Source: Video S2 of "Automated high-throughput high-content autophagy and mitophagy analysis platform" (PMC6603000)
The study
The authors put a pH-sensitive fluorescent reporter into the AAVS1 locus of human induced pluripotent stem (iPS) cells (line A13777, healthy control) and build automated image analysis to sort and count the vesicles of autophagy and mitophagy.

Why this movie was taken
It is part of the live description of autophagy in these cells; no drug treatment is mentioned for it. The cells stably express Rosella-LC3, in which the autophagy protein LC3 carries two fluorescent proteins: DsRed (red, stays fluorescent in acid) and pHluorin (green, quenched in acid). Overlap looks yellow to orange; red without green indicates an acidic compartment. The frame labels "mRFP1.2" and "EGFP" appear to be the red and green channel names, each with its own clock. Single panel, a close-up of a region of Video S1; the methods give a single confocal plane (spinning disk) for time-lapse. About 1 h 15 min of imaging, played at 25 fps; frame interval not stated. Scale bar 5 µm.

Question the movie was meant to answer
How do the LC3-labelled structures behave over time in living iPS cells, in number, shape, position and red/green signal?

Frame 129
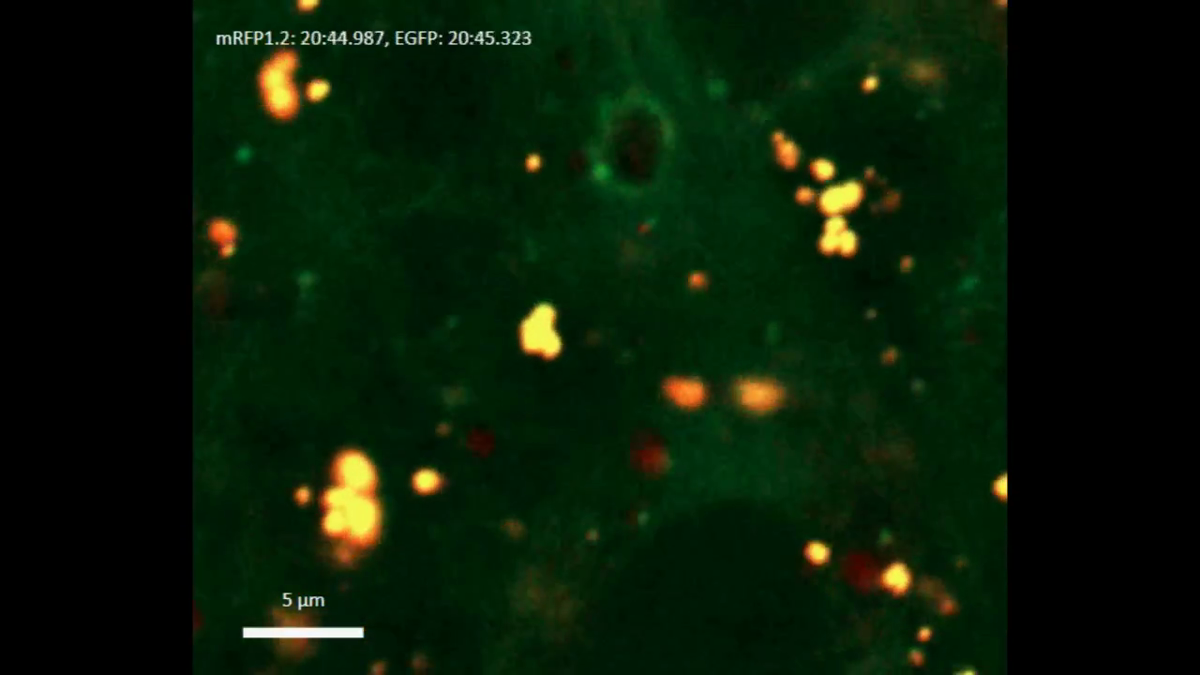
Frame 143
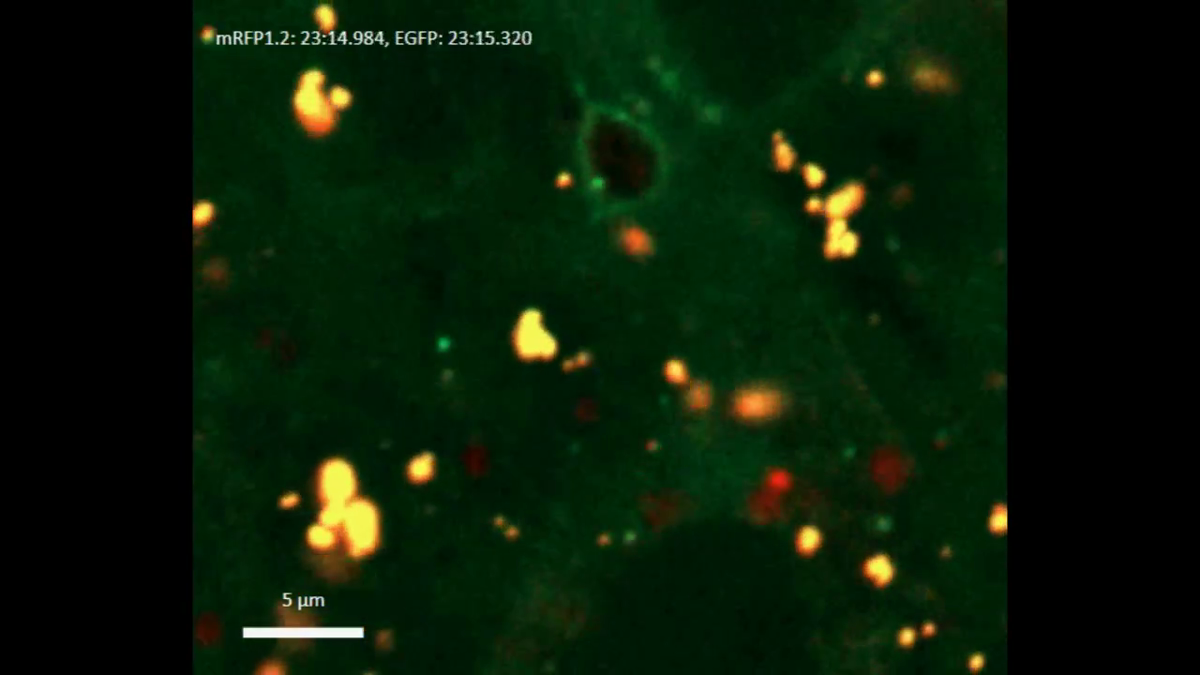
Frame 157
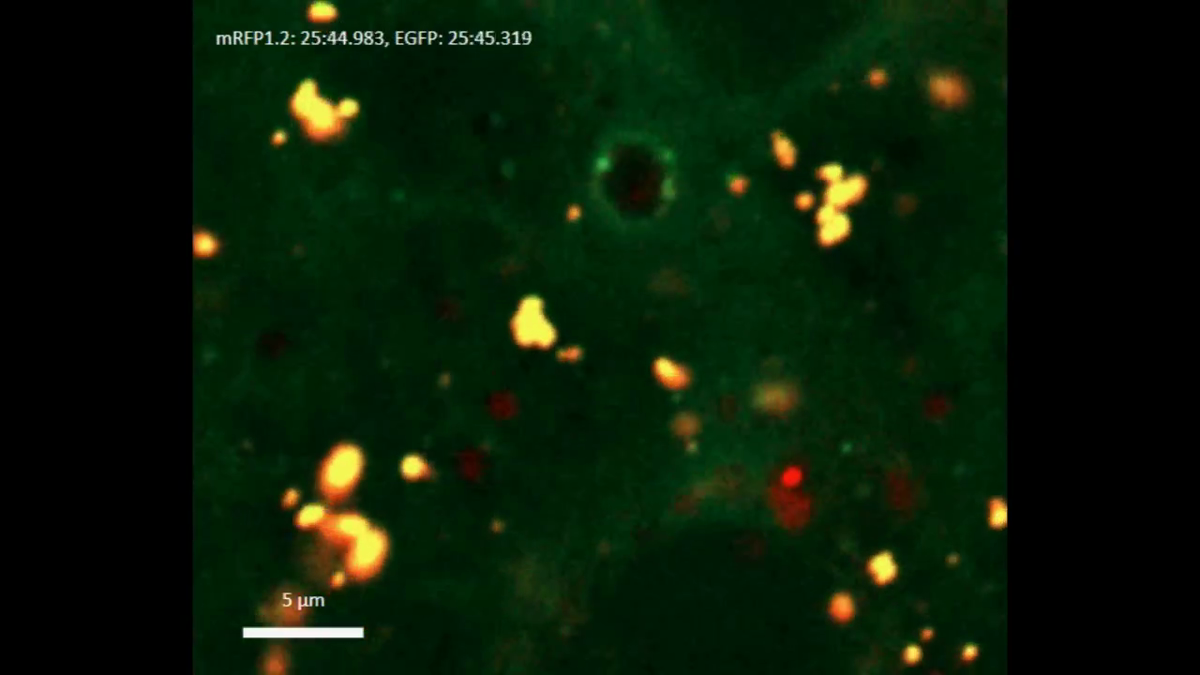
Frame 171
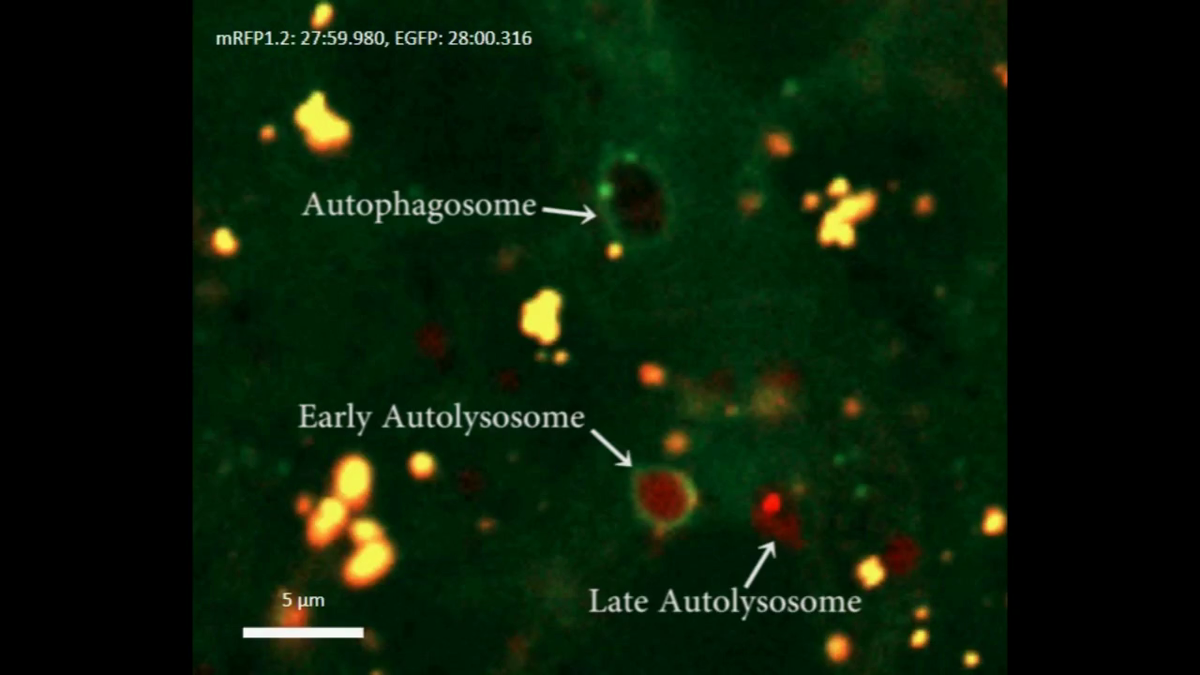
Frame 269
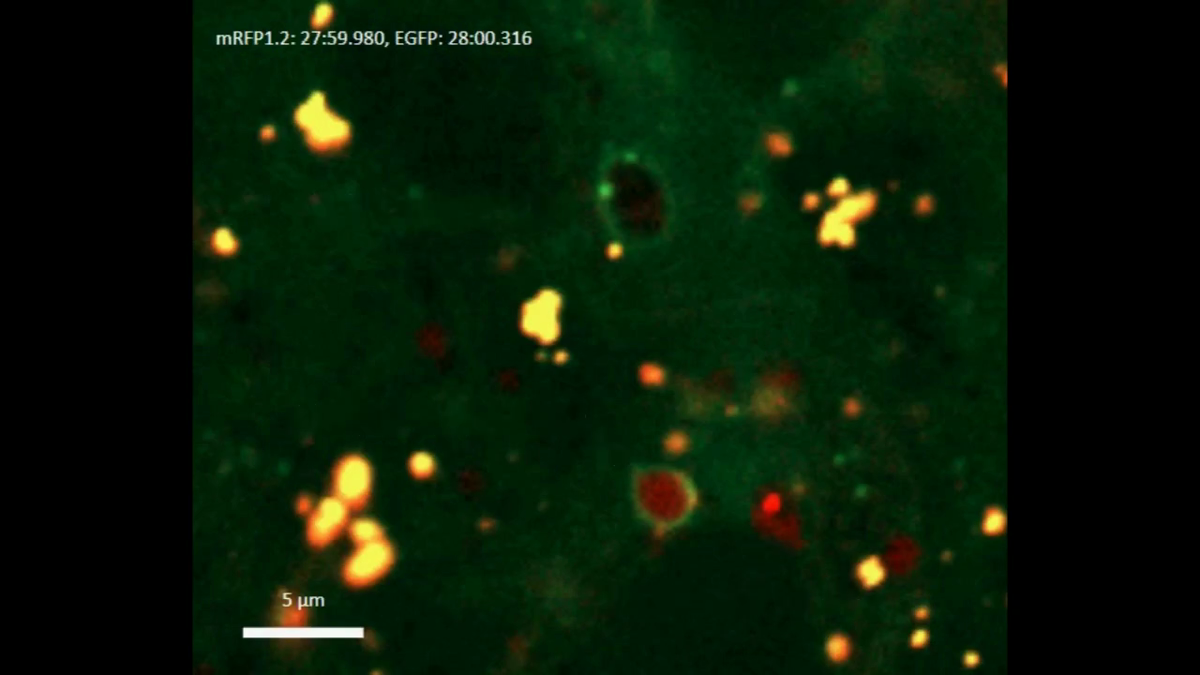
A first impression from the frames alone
A 3 µm vacuole acquires an LC3 rim and puncta but looks empty of reporter inside. Frames: the dark, pHluorin-rimmed compartment resolves around 20:00, has pHluorin-rich puncta on or just inside the rim, changes outline and returns repeatedly to 74:30 as a patchier ring. Known: canonical autophagosomes are usually smaller and enclose cytoplasm, whereas LC3 can be attached to macropinosomes and phagosomes. Inference: a lumen darker than cytosol fits a fluid-filled endocytic vacuole, possibly after uptake of a neighbour's debris in the colony. A large autophagosome around reporter-poor cargo remains possible.

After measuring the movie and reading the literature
One LC3-ringed vacuole with a nearly dark interior
In one recording of a stem-cell colony, a single 3-micrometre compartment appears in the imaging plane already wearing a coat of the autophagy protein LC3; its inside is much darker in green than the cytosol but faintly red, which an ordinary autophagosome, a partly acidic autolysosome or a coated endocytic vacuole could each produce.

First the limits: this is one object in one recording. No tracer, pH calibration, genetic test, z-stack or electron microscopy exists for it, so its origin is untested.

The compartment labelled 'Autophagosome' is real. In frames 123-170 it is a ring 3.2 µm across, its rim 1.7 times as green as cytosol around 96% of the perimeter, with lumen green falling to about 0.23 of cytosol at best focus. A green punctum sits on the rim and the outline changes.

Two parts of the first description do not hold. The vacuole is not seen acquiring its coat: no bare hole precedes it, and a defocused green cap becomes a full-sized ring within a few images, as when a coated sphere enters a single plane. Nor can the lumen be called empty: its red is about 7-11 on average against 1-2 in cytosol, and equally dark-green areas in the cleaner late frames read below 1. That control fails in early frames, where red vesicles contaminate it, so autofluorescence or a trace of reporter both remain possible. The later patchiness cannot be separated from poorer focus and falling signal.

A sealed neutral autophagosome filled with cytosol should not be this dark. Low green with weak red suggests dilute, quenched reporter, and a labelled 'Early Autolysosome' nearby keeps a green rim around a red lumen for at least half an hour. Against this, that lumen is about ten times redder, and red in our object falls from 11.4 to 7.1 rather than growing. I favour an already coated vacuole of the autolysosomal or endocytic series (about 60%), without choosing between a dilute autolysosome or amphisome and an LC3-conjugated macropinosome or phagosome. An autophagosome around reporter-poor cargo stays at about 30%. Debris uptake is not seen.

The paper half-contains the observation: Fig. 1A shows autophagosomes as dark-centred rings, and the software detects a 'hollow vesicle property'. The passages read do not ask why they are hollow. The nearest work opened shows LC3 on macropinosomes, corpse phagosomes and entotic vacuoles via ATG16L1 WD40 in other cells; what would be new is one candidate in untreated iPS cells.

No independent repeat was found: S1 is the same recording, a partial search of it gave no other dark-centred ring, and the one S3 ring is 0.9 µm with a bright lumen.

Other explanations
1. Conventional autophagosome, as the authors label it, around reporter-poor cargo: about 30%. For: DsRed+ pHluorin+ rim; Fig. 1A autophagosomes are dark-centred rings. Against: red lumen excess; rim weaker in red than the yellow Fig. 1A rings, though display scaling differs. Not excluded.
2. Neutral fluid-filled macropinosome with no reporter, as the reader proposed: about 10%. For: best-focus lumen green is near the display floor. Against: lumen red in late frames, unless autofluorescent.
3. Uptake of a neighbour's debris: a sub-case of the endocytic reading; no uptake or corpse seen. Untested.
4. Rim recruitment onto a bare vacuole at 19-20 min: disfavoured; no bare hole precedes it.
5. Blur or codec producing lumen red: disfavoured, because blur would carry green (frame 157 lumen G/R 10/13, rim 67/19) and late matched controls are near zero; raw data unavailable and early controls contaminated.
6. Late rim fading as LC3 loss: inseparable from defocus and signal loss.

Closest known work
Nearest: PMC5813257 (opened): GFP-LC3 on dextran-filled macropinosomes, apoptotic-corpse phagosomes and entotic vacuoles through the ATG16L1 WD40 domain. Same: LC3 coat on a large vacuole. Different: defined cargo, genetics, stimulated MEF/HCT116/MCF10A cells. Left as new: at most one candidate vacuole in untreated human iPS cells, of untested origin.
PMC3215747 (opened): GFP-LC3 human embryonic stem cells; puncta of autophagosome size, some LAMP-1 positive; no large hollow ring in the passages read.
PMC13199463 (opened): same sensor in neurons and organoids; counts red-only autolysosomes; no rimmed dark vacuole in the passages read.
PMC7469629 (abstract only): LAP-like non-canonical autophagy and large endocytic vacuoles in pancreatic acinar cells.
PMC8085119 (abstract only): mouse blastocyst cells engulf apoptotic neighbours; no LC3 in the abstract shown.

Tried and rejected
First tracker followed the nucleus; discarded. First S1 ring filter swamped by lettering and bright clusters; the second gave no output; the third recovered the two known rings but covered only part of S1. Rim gain at 19-20 min rejected as entry into focus. Late rim fading not claimed. Maturation by reddening looked for and not found: lumen red goes from 11.4 to 7.1. Early matched-green red controls contaminated. The idea that the paper's autophagosome counts include such vacuoles was dropped as untested.

